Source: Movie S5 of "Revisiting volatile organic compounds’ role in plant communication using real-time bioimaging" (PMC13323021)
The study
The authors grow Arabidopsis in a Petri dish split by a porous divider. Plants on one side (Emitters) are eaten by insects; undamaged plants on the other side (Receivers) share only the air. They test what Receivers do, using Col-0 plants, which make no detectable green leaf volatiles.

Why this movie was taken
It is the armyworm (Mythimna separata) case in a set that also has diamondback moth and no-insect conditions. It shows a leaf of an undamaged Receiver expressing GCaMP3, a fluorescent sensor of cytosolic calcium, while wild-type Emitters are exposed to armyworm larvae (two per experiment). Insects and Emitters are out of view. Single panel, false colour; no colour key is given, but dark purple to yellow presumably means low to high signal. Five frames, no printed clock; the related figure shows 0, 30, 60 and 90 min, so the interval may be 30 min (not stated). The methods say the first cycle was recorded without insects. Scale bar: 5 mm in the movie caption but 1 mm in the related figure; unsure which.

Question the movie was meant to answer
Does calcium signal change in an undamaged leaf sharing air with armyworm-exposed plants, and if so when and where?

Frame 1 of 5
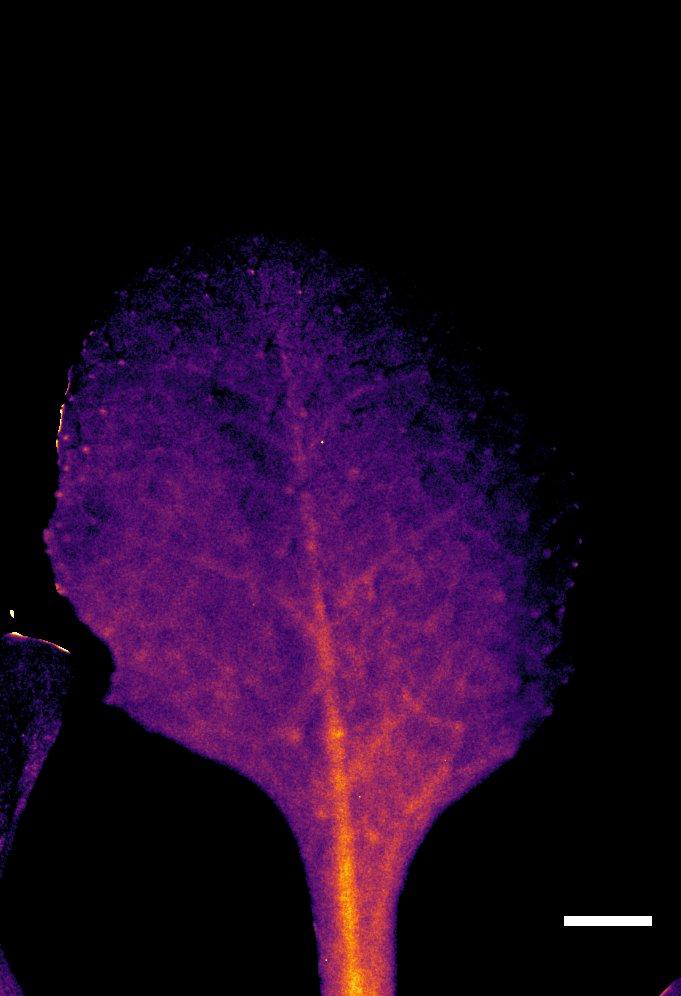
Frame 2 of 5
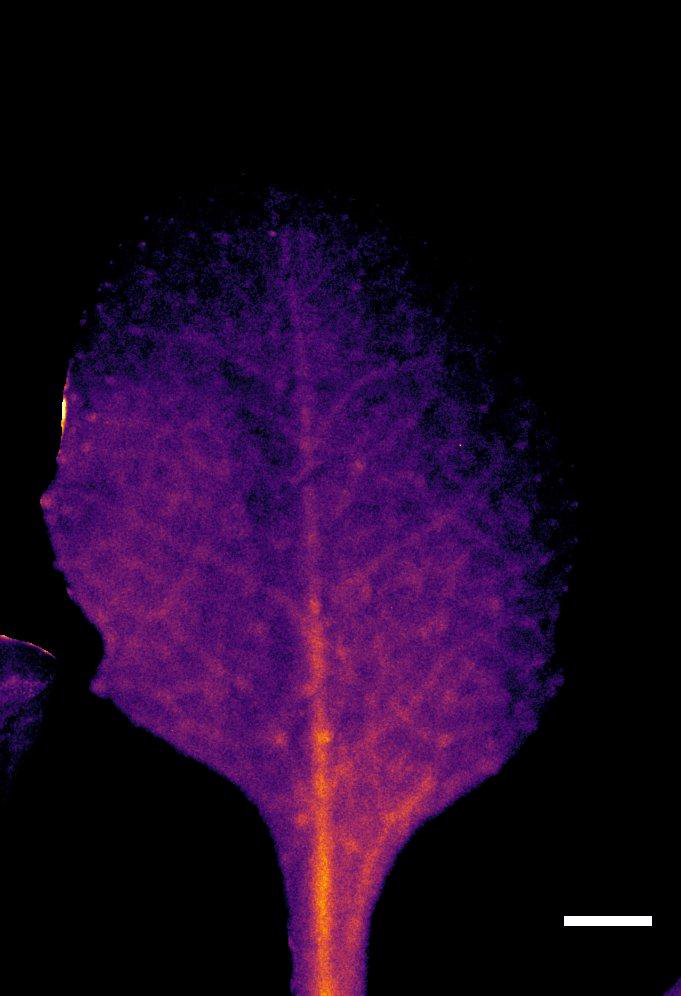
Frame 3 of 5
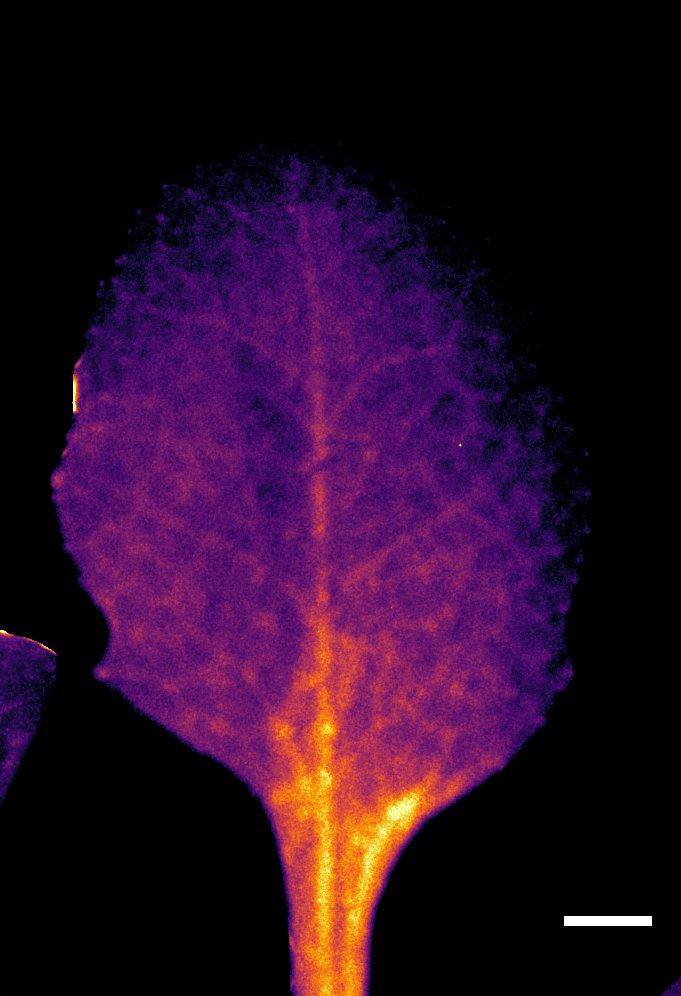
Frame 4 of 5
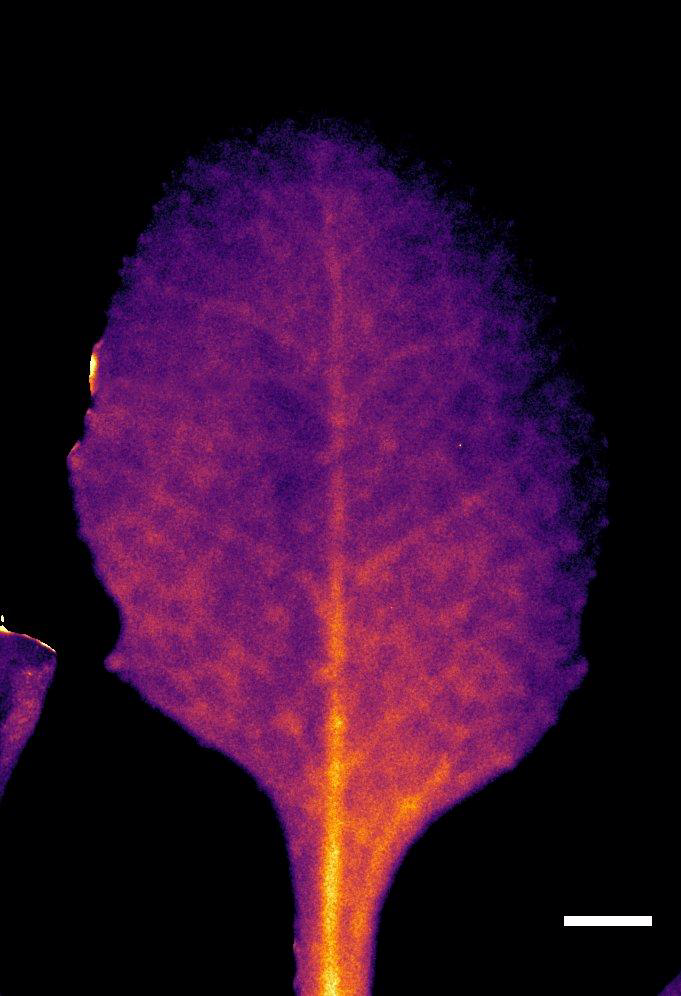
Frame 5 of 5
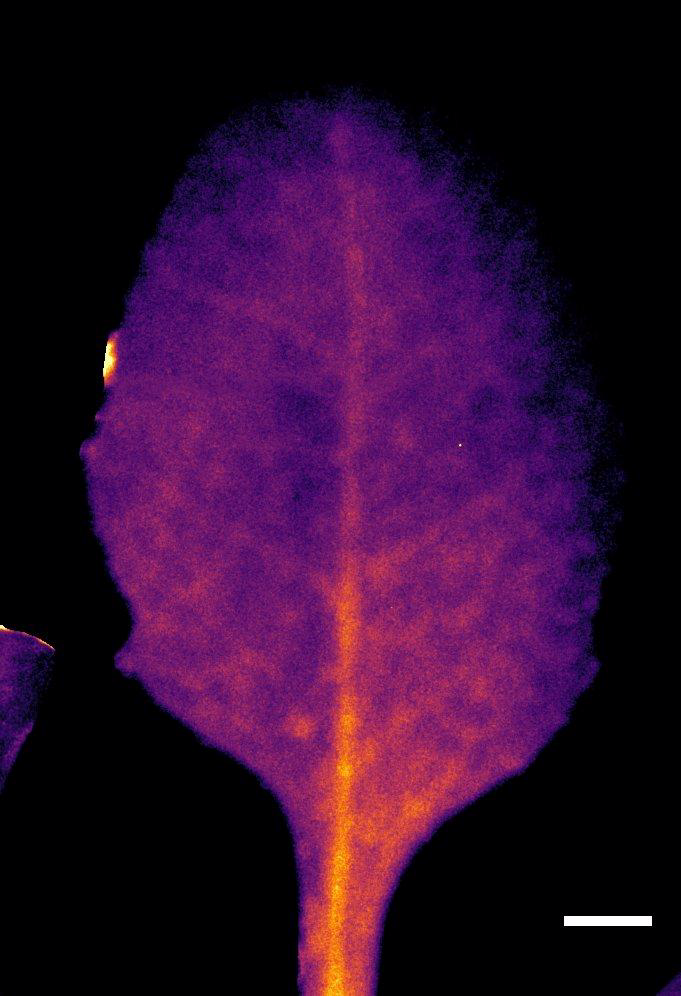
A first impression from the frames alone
A local, reversible, sharp-edged GCaMP3 flare at the leaf base of an undamaged leaf. In the frames, the base shows no rise in frame 2, flares in frame 3 and is much reduced in frame 4, while its outline barely changes. The flare does not grade smoothly into the blade: patches beside the midrib end along an oblique edge against tissue near its earlier level. Smooth changes in focus, lighting or tilt would not readily give such edges. In established work, wound-induced calcium waves follow veins, while green leaf volatiles act through stomata in the blade. By inference, this suggests a signal arriving through the petiole or local sensitivity at the base, perhaps bounded by vein territories. Cause by armyworm-exposed Emitters is not shown.

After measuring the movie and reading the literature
Brief calcium-sensor flare beside an undamaged leaf's midvein
In one frame of one uninjured leaf sharing air with plants exposed to caterpillars, the base lights up briefly, in most measured spots more beside the midvein than on it, and by the next frame this local excess is gone while the rest of the leaf is slightly brighter.

What is missing comes first. There is no reference channel, no fast time series and no no-insect calcium movie. This one leaf cannot prove that the signal is calcium, which way it travelled, or that insects caused it.

An undamaged leaf carrying the calcium sensor GCaMP3 was imaged five times while sharing air with plants exposed to armyworm. The flare at its base is real in the pixels, in one frame. Nothing rises in frame 2. In frame 3 left patches double, a right flank vein rises about 1.75-fold and the lower midrib 1.34-1.45-fold, against 1.18-fold in far blade. In four of five regions beside the midvein the rise exceeds that on the lower midrib; the patch just right of the midrib does not. This survives comparison with both neighbouring frames and matched blur. Under strong display gamma one upper-left patch loses its lead in absolute size, though not in ratio.

By frame 4 the excess is gone, and the same regions match a leaf-wide rise of about 1.4-fold. That wider rise may partly be illumination, since a neighbouring leaf fragment brightens too. The edges are bounded, not sharp: two to four times the width of the petiole margin.

The best explanation is a calcium transient that arrived by veins and spread a short way sideways, caught once by sparse sampling. Such vein-to-lamina spread is established for wounded plants. Focus worsens steadily, whereas the flare comes and goes.

The one comparable movie, with diamondback moth, repeats it partly: a one-frame rise at the base, larger than the midrib on the right flank in four of five rows, but smaller on the left in three.

Evidence against an insect cause: two printed wild-type Receivers have bright bases at time 0, before any effect of insects. Evidence against reading edges as calcium: mutant Receivers described as non-responding show edged bright areas. The paper's population data do show greater advance along the midvein with insects.

The paper prints this frame and plots advance at 1 h and retreat at 1.5 h. It calls the increase predominantly midvein and measures only midvein length and a midvein ratio. What is left is small: in this leaf most of the strongest change lay beside the midvein, which that measure would miss. Whole-rosette imaging every few seconds with a ratiometric sensor, with and without insects, would decide origin and cause.

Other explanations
1. Spontaneous, handling-, touch- or light-evoked calcium transient unrelated to Emitter volatiles (about 25%; same signal, different cause). For: basal brightness at time 0 without insects in 2 printed wild-type Receivers (Fig. 2a 'None', Fig. S5 top); the leaf moves throughout; touch-induced leaf calcium is published. Against: no flare in frame 2, presumably the first after insect addition; published touch signal starts at the leaf tip, and no tip rise is seen; the paper's control group differs in distance along the midvein, n at least 10.
2. Optical change from tilt, thickness, shading or focus (about 10%). For: pose and focus change; Fig. S4 edged bands in both printed mutant Receivers described as non-responding. Against: defocus is steady while the flare reverses; simulated blur cannot produce the rise; tissue between the bright flank and midrib rises only 1.35x.
3. Local volatile perception at the base (about 5%). For: exposure was whole-dish. Against: petiole and veins are included; leaf-volatile responses elsewhere began at the tip, but there the chemical was placed at the tip, so this is weak.
4. Stitching seam or rescaling (under 1%): no seam; the base falls while the blade rises between frames 3 and 4.

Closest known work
Nearest: PMC12411437 (passages opened): GCaMP3 waves reach systemic Arabidopsis leaves through veins, then spread between veins; spread reduced in cngc2, cngc4. Same: vein arrival with lateral spread. Differs: wounding, about 20-60 s, whole lamina crossed. What is left as new: this pattern in 1 unwounded leaf in a volatile-exposure assay.
PMC13323021 (source, opened): same frame displayed, midvein length plotted, lateral pattern not described.
PMC9586480 (passages opened): wound-released amino acids leave the xylem laterally and drive calcium waves; a possible mechanism.
PMC10582025 (passages opened): airborne leaf volatiles raise calcium, from the tip when applied there; no spread to unexposed leaves, which counts against internal relay.
PMC10511701 (introductory passages): touch calcium from tip toward petiole; rival trigger.
PMC4399992 (listed in a check, not opened): vascular architecture; lead only.

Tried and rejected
Powell registration gave no output; replaced by grid search plus optical flow. A moving notch at the left petiole edge (x about 300, y about 950) is a registration error, not interpreted. Seams and repeated frames: none; the row test does detect the scale bar. Blur and gamma as sources of the flank excess: blur rejected; gamma rejected for ratios and for 3 of 5 regions in absolute size. Neighbour-leaf fragment as gain reference (27.9, 35.5, 37.0, 62.4, 41.6): it moves, so not used; its rise in frame 4 parallels the leaf-wide rise, which could therefore partly be gain or illumination. 'Razor-sharp edge' rejected. The end of a check failed and was redone in a check. Movie S3 viewed, not comparable; Movie S2 opened, not measured.

